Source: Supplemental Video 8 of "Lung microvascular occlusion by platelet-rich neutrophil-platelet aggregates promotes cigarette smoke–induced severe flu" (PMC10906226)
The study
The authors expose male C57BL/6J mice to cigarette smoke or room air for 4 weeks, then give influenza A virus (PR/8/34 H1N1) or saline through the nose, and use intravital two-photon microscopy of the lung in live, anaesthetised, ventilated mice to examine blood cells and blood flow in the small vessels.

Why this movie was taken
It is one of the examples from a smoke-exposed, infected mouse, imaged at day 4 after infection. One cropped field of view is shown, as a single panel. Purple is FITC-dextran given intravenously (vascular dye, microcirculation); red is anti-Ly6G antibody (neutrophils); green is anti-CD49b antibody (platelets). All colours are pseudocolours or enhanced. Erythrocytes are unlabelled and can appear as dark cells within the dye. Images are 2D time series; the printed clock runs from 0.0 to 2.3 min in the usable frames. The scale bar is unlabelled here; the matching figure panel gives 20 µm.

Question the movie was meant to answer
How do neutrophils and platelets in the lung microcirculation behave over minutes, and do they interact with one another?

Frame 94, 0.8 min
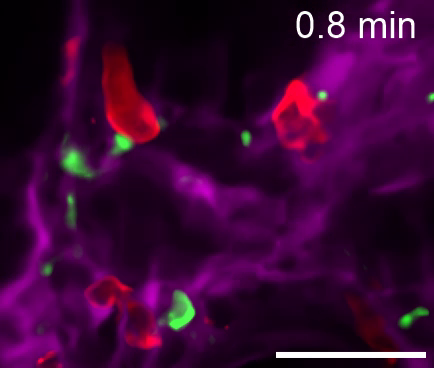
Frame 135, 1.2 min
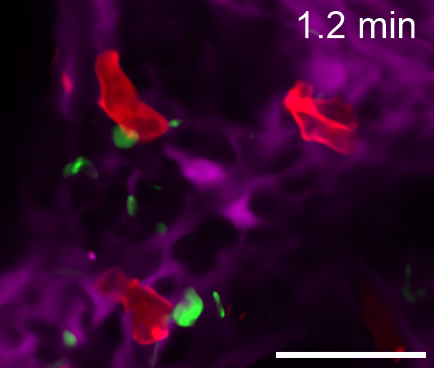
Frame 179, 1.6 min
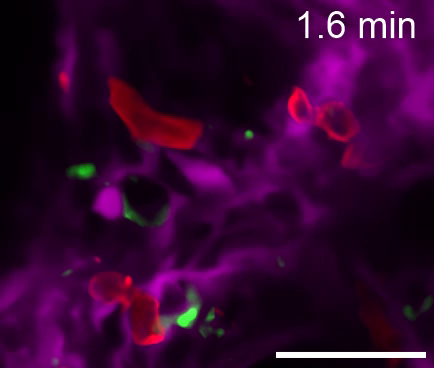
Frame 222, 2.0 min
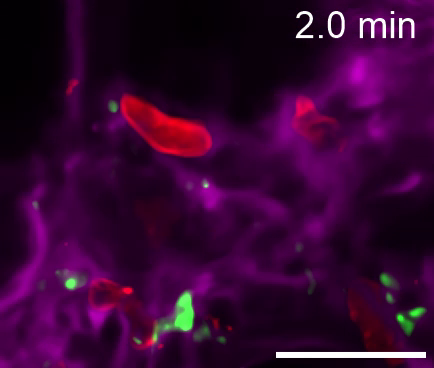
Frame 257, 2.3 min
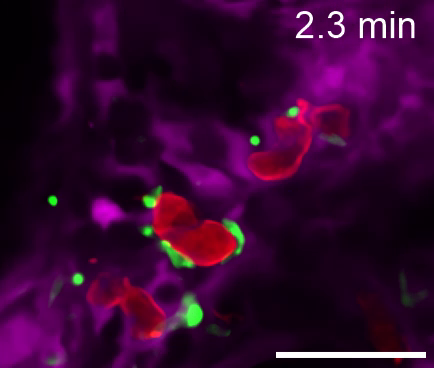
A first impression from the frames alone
Tiny Ly6G-positive particles gather beside the lower neutrophil's platelet cluster. Small Ly6G-positive specks, well below cell size, are seen beyond the cluster at frame 118 and recur at frames 132, 139, 154, 198, 205, 222, 227 and 249. They look most numerous around frames 205-227 and are at most faint early on. The notes do not mention them. Neutrophils are known to shed membrane vesicles and leave membrane tethers, and a neutrophil held in flow with platelets attached could shed Ly6G-bearing fragments that lodge nearby. Whether the particles come from this neutrophil is inference.

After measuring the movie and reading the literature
Neutrophil-marker dots beside a dark unlabelled body
In one spot of one lung movie from a smoke-exposed, flu-infected mouse, tiny dots in the neutrophil-label colour lie at the edge of a small dark unlabelled body beside a platelet clump; they are there almost from the start, seem to brighten over two minutes, and their origin cannot be told from this movie.

The decisive tests cannot be run on this movie: no early frame lies in the same plane as the late ones (all 95 best-matched frames are from frame 83 on), and there is no z-stack, phagocyte or DNA label, or isotype control. What follows concerns one site in one movie.

The dots themselves are real. On the far side of the platelet clump attached to the lower neutrophil, 86 of 95 well-registered frames show at least one red speck. They cluster about 34-fold over the rest of the field and carry almost no dye or platelet signal. They are only one or two original pixels wide, so their shape and exact number are unsafe.

Two details of the first reading are wrong. Specks are visible from frame 6, with two or three by frames 38-61. And they lie at the lower-left edge of, or inside, a small dark body outlined by dye, rather than simply beyond the clump. Aligned to that body they fall into two patches from about frame 66, suggesting they are held there.

The increase is less certain. Red signal per 11-frame block is higher in all 15 blocks after frame 88 than in 7 of the 8 before, while three fixed spots and the lower neutrophil do not rise. Registered mean counts go from 0.4 to 2.0. But a strict count without registration does not rise after frame 45, the dark body shifts, darkens and matches better with time, and another half-seen neutrophil brightens. Focus change contributes by an unknown amount.

Shedding by the neutrophil is untested. No tether or detachment was seen, though a single-plane movie at half-second steps could miss it. Red-only specks are detected in all five other movies opened, at 0.58-1.23 per frame, including a room-air flu movie; close-ups of two show them in dark areas. A build-up beside a platelet clump was seen in none, but only two were inspected closely. Antibody clumps, autofluorescence and material held by an unlabelled cell all remain open.

The paper's Fig. 3B, which shows this field, does not mark the specks, and no text passage found mentions them. The nearest paper opened shows Ly6G-positive neutrophil vesicles attached in live liver vessels. What would be new is only the lung setting and this dark body, and it is unproven. A z-stack with isotype control, a phagocyte marker and a neutrophil reporter would decide it.

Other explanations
(1) Fragments or vesicles shed by the adjacent platelet-bound neutrophil, ~20%. For: Ly6G channel only; red signal rises; platelets lie at the same edge in later frames (from about frame 95). Against: no tether or detachment seen in the sheet of frames 1-256; the platelet clump lies between; specks at frame 6. A ~0.5 s, single-plane movie could miss it, so this is not excluded.
(2) Antibody aggregates or red autofluorescent granules, ~25%. For: red-only specks occur in all 5 other movies, including the room-air flu movie. Against: no signal in the other two displayed channels, though thresholded pseudocolour weakens that. No isotype movie.
(3) NET fragments, ~4%: no DNA label, untestable here.
(4) Noise or compression, ~1%: rejected by fixed clustering.
Line-like shapes at frames 139, 216 and 255 are plausibly motion smear of neighbouring dots (inference).

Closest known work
Nearest: PMC10897202 (opened, passages): Ly6G+ neutrophil vesicles imaged live in liver sinusoids in endotoxaemia, attached to endothelium, leukocytes and NETs; injected vesicles mostly taken up by Kupffer cells. Same antibody clone and speck-like look; there identity was backed by markers. Left as new here: only the place (lung, flu plus smoke) and the dark body beside a platelet clump, in one site, unproven. 
PMC5116072 (opened, passages): platelet contact induces neutrophil vesicles that platelets take up, in pneumonia work; here specks lie apart from platelet signal. PMC7806483 (opened, passages): trails left by migrating neutrophils; the lower neutrophil here stays put. PMC8632260 (opened, passages): influenza lung intravital imaging with platelet aggregates and NETs; no Ly6G specks in the passages read. PMC4221155 (opened, passages): NET fragments in lung capillaries of LPS mice. PMC13419584 (abstract in search only, not opened): motile anuclear neutrophil cytoplasts in lung capillaries.

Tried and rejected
Loose spot detector: mostly compression noise, replaced. Strict unregistered count: found the cluster but no rise after frame 45, against the claim. Bleed-through: rejected by channel contrast; the same test does flag red-plus-purple specks at (258,90), B +52. Global red gain: rejected by three fixed spots and the lower neutrophil, although the lower-right neutrophil does brighten. Early frames matched by dye pattern: early 0-2.8k (one 3.9k) against late mostly 2.3-9.8k (a few at 370-500), with poorer early matches. Focus drift: reduced by registration, not excluded.

